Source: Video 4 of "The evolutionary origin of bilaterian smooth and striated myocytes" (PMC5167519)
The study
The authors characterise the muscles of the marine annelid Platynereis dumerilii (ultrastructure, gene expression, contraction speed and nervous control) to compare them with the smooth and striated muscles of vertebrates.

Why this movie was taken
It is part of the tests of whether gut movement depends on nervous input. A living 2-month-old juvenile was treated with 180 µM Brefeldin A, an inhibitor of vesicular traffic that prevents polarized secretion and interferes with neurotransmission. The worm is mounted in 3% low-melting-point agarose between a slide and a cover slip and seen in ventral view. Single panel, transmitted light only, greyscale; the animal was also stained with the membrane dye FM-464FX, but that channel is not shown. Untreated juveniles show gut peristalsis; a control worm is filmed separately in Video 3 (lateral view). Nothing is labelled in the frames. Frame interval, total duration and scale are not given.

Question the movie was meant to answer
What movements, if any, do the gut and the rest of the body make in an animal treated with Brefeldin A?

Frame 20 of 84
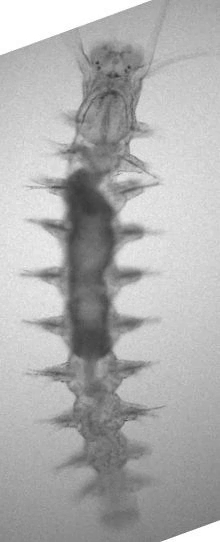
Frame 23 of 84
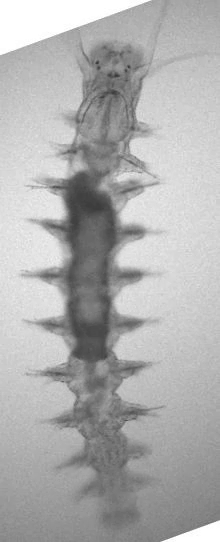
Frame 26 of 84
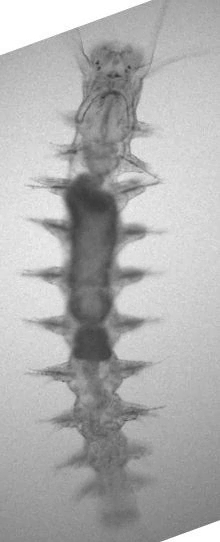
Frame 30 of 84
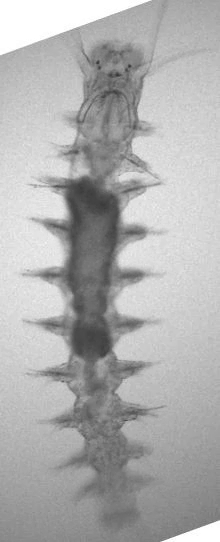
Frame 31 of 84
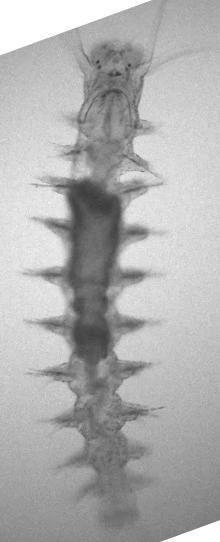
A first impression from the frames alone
Headward hindgut bands precede midgut rings, so the rhythm may start behind the midgut. Seen: paler and darker bands run headward in the hindgut and reach the stalk around the time the midgut rim rounds, later about one per midgut ring. Inference: the pacemaker could lie in the hindgut, and headward pumping could draw in water through the anus. Established knowledge: headward peristalsis also moves blood in annelid dorsal vessels and gut sinuses, so the bands might be vessel or sinus pulses coupled to gut contraction, and not the hindgut wall itself. Contents pulled by midgut shortening are another reading. No sharp hindgut constriction is visible.

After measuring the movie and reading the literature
Hindgut waves outpace midgut rings at first
In one drug-treated marine worm, waves run headward along the hindgut on a steady beat, and the neighbouring midgut starts out slower and nearly catches up, so the hindgut waves are real but do not each set off a midgut contraction.

The tests that would settle the pacemaker question could not be run: separating hindgut from midgut, or imaging the hindgut in focus. What follows is timing in one animal.

The headward hindgut bands are real. Stripes rise through the hindgut from about y=440 in every cycle. Ten events at y=430 reach y=421 and y=404 later in 10 of 10 cases, and y=412 in 9 of 10. Background is flat. On the right of the curved tube no direction can be assigned (0.50), so part of the banding is sway. Behind y=480 nothing can be followed, so the true start of the bands and any link with the anus are unseen.

Do the bands pace the midgut? Not one for one. There are 10 hindgut events, about 7.8 frames apart, and 8 midgut rings, about 9.3 apart (p=0.03). All 7 ring intervals last longer than one hindgut cycle, but the excess shrinks: 1.49, 1.31, 1.17, 1.26, 1.08, 1.06, 1.08. The hindgut stays steady while the midgut period falls from 10.5 to 8.3 frames. The last four rings come at a similar point of the hindgut cycle. This supports the first reader's words 'later about one per midgut ring', and suggests partial entrainment.

Several results weaken this. Without the first interval p is 0.051, and in the second half alone 0.11. A one-to-one simulation gives so few events in 9% of runs. One midgut row (y=350) gives 8.92 cycles instead of about 8. Coherence across the junction is low (0.08-0.30), but randomised signals do no better, and the second-half value of 0.68 is not above chance. Independent rhythms therefore remain open.

The early mismatch speaks against passive drag by the midgut. A blood vessel remains a serious rival: Platynereis juveniles have a pulsatile dorsal vessel. The rhythm is confined to the hindgut tube, but an opaque midgut could hide a vessel.

In the untreated worm, four midgut waves also start at the hind end and run headward, with others running tailward from the front, so a hind start is not only a drug effect. Its hindgut is too dim to judge. In the 6-day larva, junction movement comes before the large midgut movement in one event.

Figures 2, 4, 5 and 6 and the passages examined give no direction, origin or hindgut timing. The nearest known result is the frequency step of the mammalian intestine. The finding is a modest candidate, to be tested by cutting at the junction.

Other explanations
1) Strict one-to-one triggering by the hindgut (first reader's strongest form). For: headward on both sides, near one-to-one late. Against: 7/7 ring intervals longer than a hindgut cycle, lag from latest hindgut event to ring 6.0, 0.9, 3.2, 5.5, 6.0, 7.9, 0.2, 0.7. 0.08.
2) Two independent rhythms whose periods happen to come close. For: no coherence above chance in either half. Against: midgut converges on the steady hindgut beat. 0.3.
3) Passive drag or contents pulled by midgut shortening. Predicts midgut frequency and fixed lag; against, early mismatch. Likely only next to the rim. 0.08.
4) Blood vessel or gut-sinus pulses. The frequency evidence does not exclude this; dorsal vessel is pulsatile in Platynereis juveniles. Against: rhythm confined to the hindgut tube; but the opaque midgut would hide a vessel. 0.22 (a question about what moves, so not additive with 1-3).
5) Sway of a curved tube: right side shows no direction (0.50) and at y=404 the edges differ in count. Partly true, and weakens the word 'peristalsis'.
6) Imaging artefact: background flat, off-body power flat. 0.03.
7) Water drawn in through the anus: untested; no signal behind y about 480.

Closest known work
PMC7494877 (passages opened), nearest: mammalian small-intestine waves on frequency plateaux with steps where coupling is weak, phase slip and waves ending in dislocations. Same: faster region next to slower one with slip. Differs: vertebrate, waves run away from the mouth, dislocations shown directly. Left as new: a candidate of this in an annelid hindgut-midgut, running headward.
PMC8874353 (passages opened): chick embryo map of wave origins; midgut mostly bidirectional, hindgut waves towards the anus. Differs in direction and species.
PMC4307165 (passages opened): MIP raises Platynereis gut peristalsis and MIP neurons innervate the hindgut; no direction or regional rhythm in passages found.
PMC7771090 (passages opened): pulsatile dorsal vessel and gut sinus in Platynereis; supports the vessel rival.
PMC4740389 (abstract opening only): coupled-oscillator model of intestine.
Headward hindgut peristalsis in annelids is, from memory, known in older literature; my searches did not find it.

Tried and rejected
Following single bands through y=366-400: rejected, rim creeps and edges disagree. Neighbouring-row cross-correlation: mostly 0-3 frame headward lags, but negative lags and 5-6 frame jumps in places, probably aliases of the period. Wenckebach-like lost wave: pairing ambiguous by one period. Low junction coherence as proof of independence: dropped, phase-randomised signals give the same. Video 3 hindgut rhythm: no clear peak in the wave band. Video 2: one event only. At y=436 the event is a median 0.5 frames before y=430, 9 of 10 in the headward sense, too small to place an origin.

